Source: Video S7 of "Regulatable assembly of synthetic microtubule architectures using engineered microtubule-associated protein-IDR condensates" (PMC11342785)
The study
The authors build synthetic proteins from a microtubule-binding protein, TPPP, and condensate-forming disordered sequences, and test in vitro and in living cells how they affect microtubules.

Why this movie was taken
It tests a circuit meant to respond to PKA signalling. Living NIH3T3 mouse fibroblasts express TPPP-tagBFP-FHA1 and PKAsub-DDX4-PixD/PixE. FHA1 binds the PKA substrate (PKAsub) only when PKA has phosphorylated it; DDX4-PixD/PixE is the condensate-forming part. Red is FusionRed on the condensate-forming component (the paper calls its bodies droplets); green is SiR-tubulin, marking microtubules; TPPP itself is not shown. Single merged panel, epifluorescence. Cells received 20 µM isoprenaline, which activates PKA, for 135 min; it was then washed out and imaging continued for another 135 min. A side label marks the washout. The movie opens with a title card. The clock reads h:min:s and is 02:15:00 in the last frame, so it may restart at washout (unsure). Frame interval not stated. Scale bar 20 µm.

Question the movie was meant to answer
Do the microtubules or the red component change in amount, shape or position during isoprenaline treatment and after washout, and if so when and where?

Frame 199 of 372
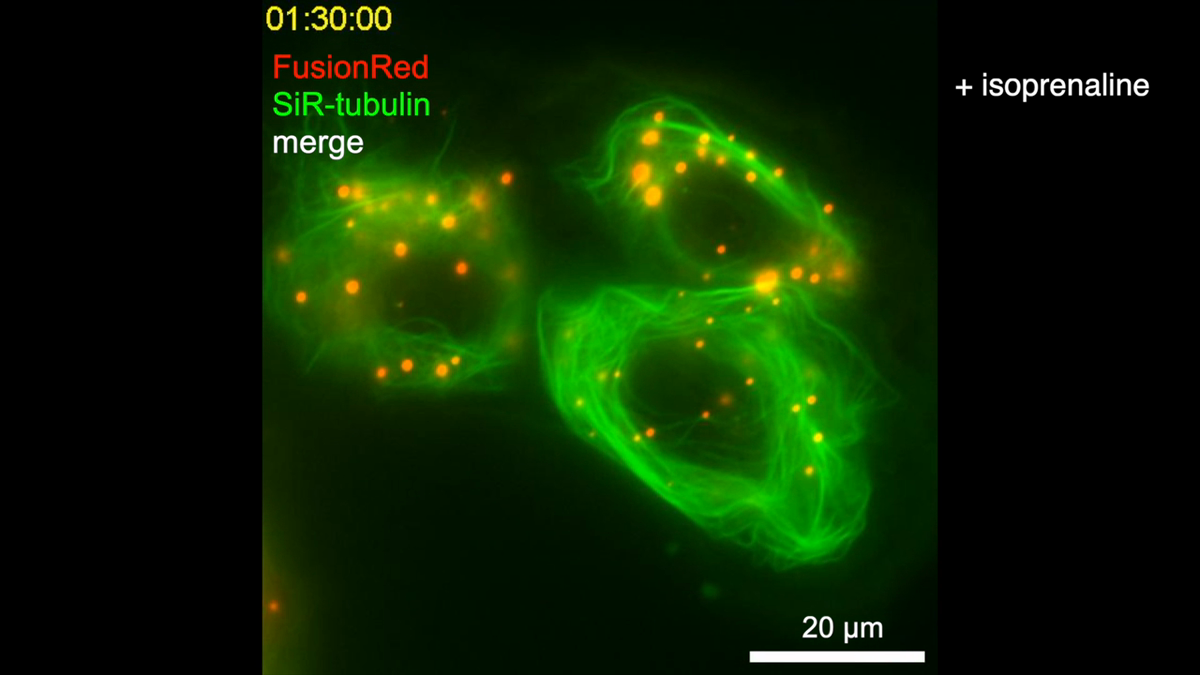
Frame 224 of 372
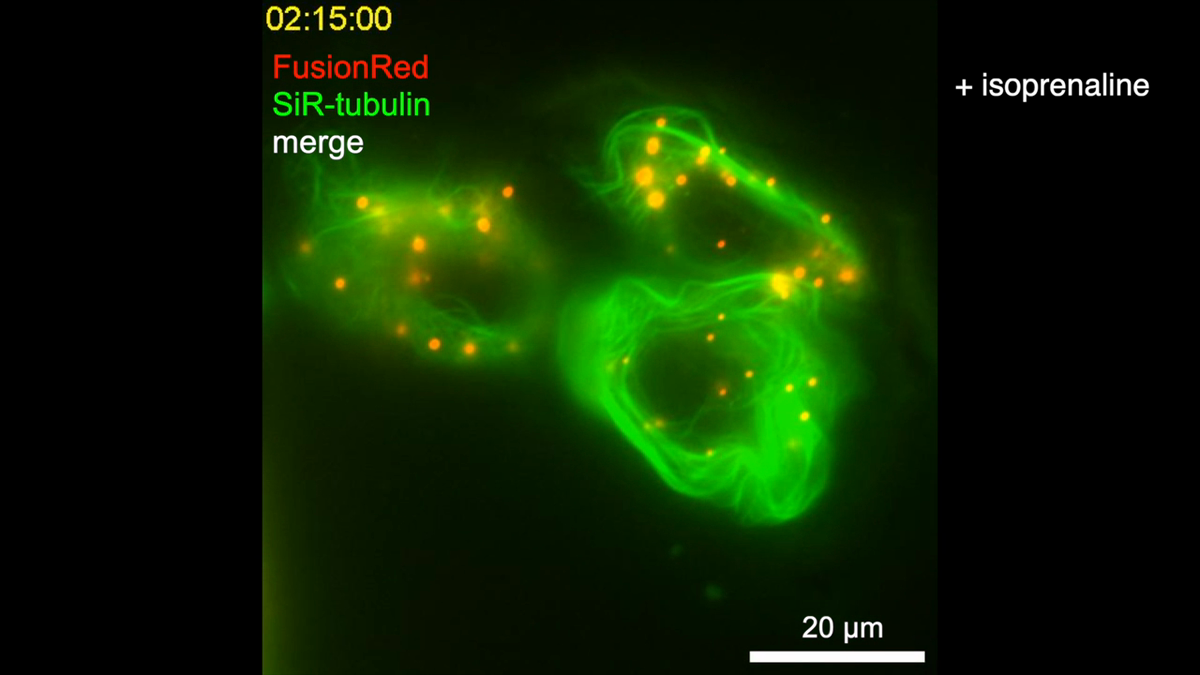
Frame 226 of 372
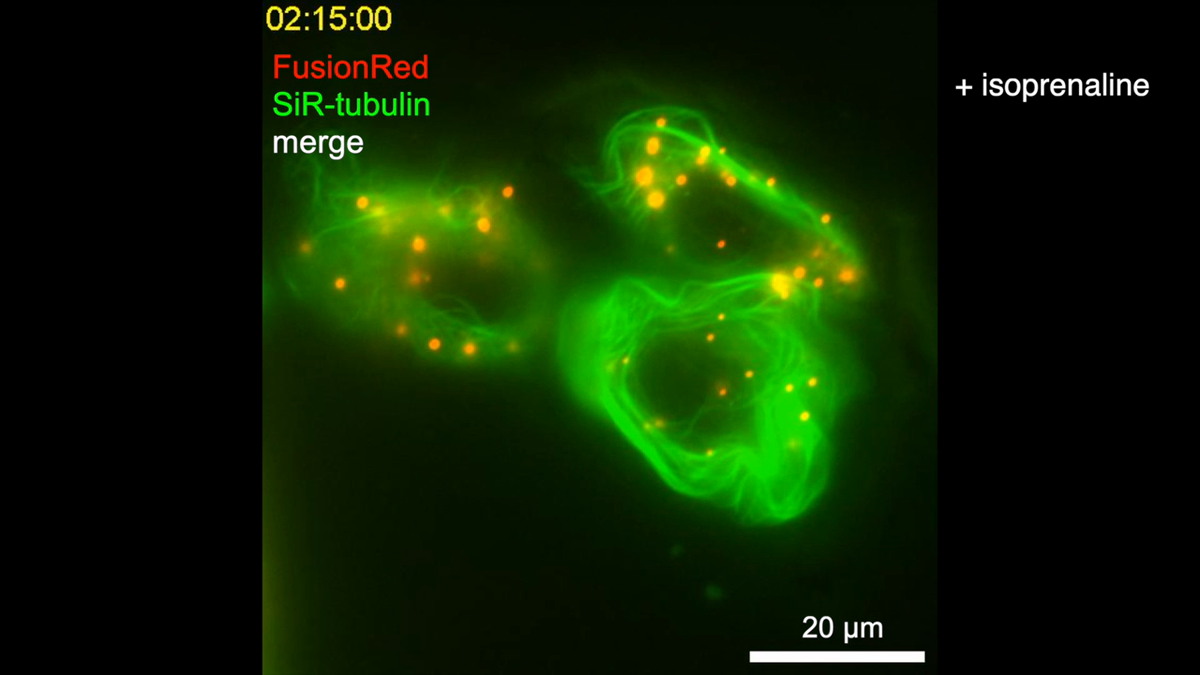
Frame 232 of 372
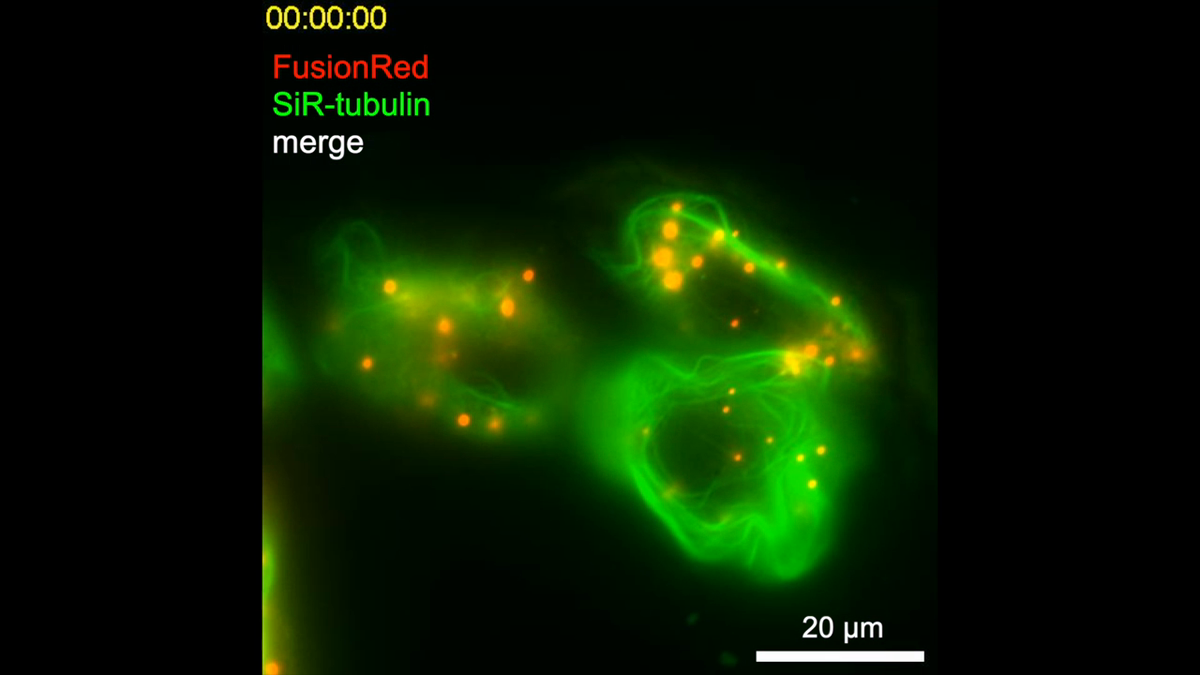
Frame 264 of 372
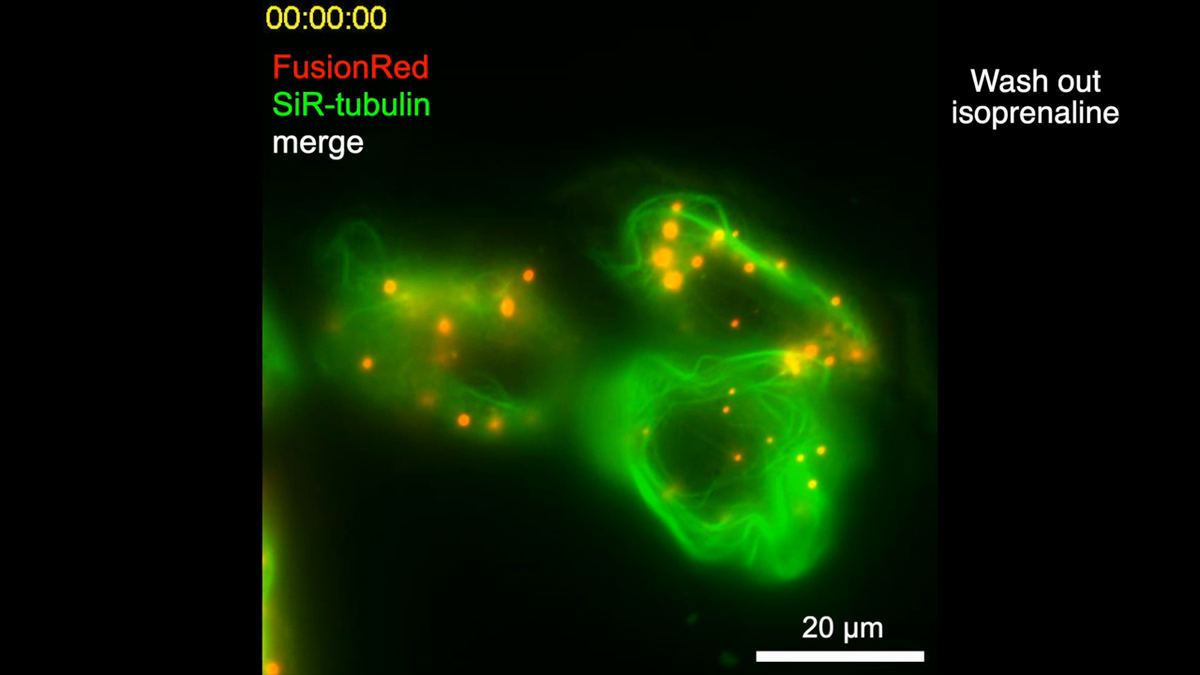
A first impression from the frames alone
A row of close neighbouring droplets stays unfused for over two hours, then two join late in washout. Large droplets lie very close together from about 90 min of isoprenaline until 90 min after washout, keeping nearly the same order. By 105 min after washout two have joined into a lobed body that then compacts. The notes record the late fusion but not the long arrest before it, although coarsening in this cell was quick in the first hour of drug. Something may hold the droplets apart: filaments between them, tethering through TPPP, or a tubulin-rich shell. If that hold depends on PKA, its late release is the expected sign of reversal. Projection is a serious alternative, because droplets at different heights can look adjacent without touching.

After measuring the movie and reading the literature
Neighbouring droplets stay apart, then join late
Two large protein droplets beside one cell's nucleus stayed close together but unjoined for about three and a half hours, with a visible gap at 7 of 12 time points and possible contact at the other 5, then came together with a third droplet that had moved in; the movie does not show that anything held them apart or that removing the drug released them.

What is untested comes first: real contact needs 3D imaging, and a hold by microtubules or PKA needs a perturbation or the matched control at usable size. None is available here.

The first reader saw a row of large condensates beside the upper cell's nucleus that stayed unfused from late drug treatment until 90 min after washout, then joined. The row is real: A, B and C keep their order. This is one row in one of three cells.

'Arrest' needs contact without fusion. On simulated blurred spheres, touching pairs gave an apparent gap of at most 0.52 um, and pairs that truly touch in the movie gave 0.29-0.57 um. Against that scale B and C are separated at 7 of 12 time points, including all five under drug. At the other five, 0-60 min of washout, they lie near the contact limit. Contact for about an hour is therefore possible, and this counts against my reading. They then part again before joining, and B is out of focus in that period while C is sharp, so different heights would also explain it.

The event differs from the description. Droplet D moves in from the right, and by 105 min B, C and D form a three-lobed body. It is rounder at 120 min but elongated again at 135 min, so complete coalescence is unproven. A never joins.

Does washout release a hold? Merge candidates per close pair-step in the whole field are 15/80 in late drug and 13/71 in all washout, after 73/227 early in drug: no rise. Fusion also works under drug, since body C rounded from aspect ratio 1.62 to 1.10 in 30 min (one event). On the other side, 11 of 23 close pairs persisted late in drug and 0 of 4 early in washout; focus changed then, and the numbers are small. The census also failed to follow B-C under drug. Bundling timing does not decide: the text says baseline within 1 h, the plot still falls to 135 min.

My preferred account, an inference, is few encounters between large, slow bodies until cell movement brought three together. Coalescence of synthetic condensates limited by the confining cytoplasm is already described (PMC10541124); microtubules aid coalescence of viral condensates (PMC11125917). The source paper's Fig S7 shows the row before and after but does not discuss fusion; its control is thumbnails, and S4, S6 and S8 lack this circuit. A filament spacer is not excluded, but one event cannot support it.

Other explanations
R1. Different heights, so B and C overlap in projection at wo 0-60 without touching (about 22%). For: B blurs while C stays sharp; the left cell's bright droplets go 11 (iso 135), 6 (wo 15), 21 (wo 90), as focus is lost and regained. Against: cannot explain the lateral gap under drug, and needs none there.
R2. Filaments or an elastic network between droplets (about 9%). For: fibres run beside the row; unfused near-contact at wo 0-60. Against: nothing between B and C is resolved; no perturbation.
R3. PKA-dependent TPPP hold released by washout (about 3%). For: order of events (1 event); 0 of 4 pairs persisting at wo 15-60. Against: no rise in merge candidates (13/71 against 15/80); the text puts bundling at baseline within 1 h, before joining at 90-105 min, though Fig 5H shows it still declining to 135 min, so timing is not decisive; A stays apart; in wo 60-105, 3 of 7 other pairs stay separate.
R4. Tubulin-rich shell: green rims cannot be told from bleed-through; not testable.

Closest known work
PMC10541124 (opened passages), nearest: synthetic condensates fall in number and grow by coalescence, which crowding and cytoplasmic confinement frustrate and actomyosin helps. Same: encounter-limited coarsening in cells. Differs: no microtubule-binding circuit or PKA. Left as new: only one anecdote in a TPPP/DDX4-PixDE cell.
PMC11125917 (opened passages): review; microtubule depolymerisation impairs viroplasm coalescence. Same: microtubules affect coalescence. Differs: microtubules help; viral.
PMC8613291 (abstract only): chromatin network retards nucleolar coalescence. Differs: nucleus, simulation.
PMC11788481 (abstract only): simulated long-lived multidroplet states.
PMC11342785 (source, opened): no fusion timing.

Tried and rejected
A first pair census and pair list counted on-screen letters as droplets; an earlier one did not mask the scale bar either. All rejected and redone with text masked. My first claim, that a gap is seen at all 12 time points, was withdrawn after calibration: blur alone gives touching spheres an apparent gap of up to 0.52 um. Area conservation is inconclusive because of saturation and defocus. Green-channel gaps were negative at wo 15 and 30 and were not used. The drug-to-washout step was excluded from merge counts because of the stage shift.

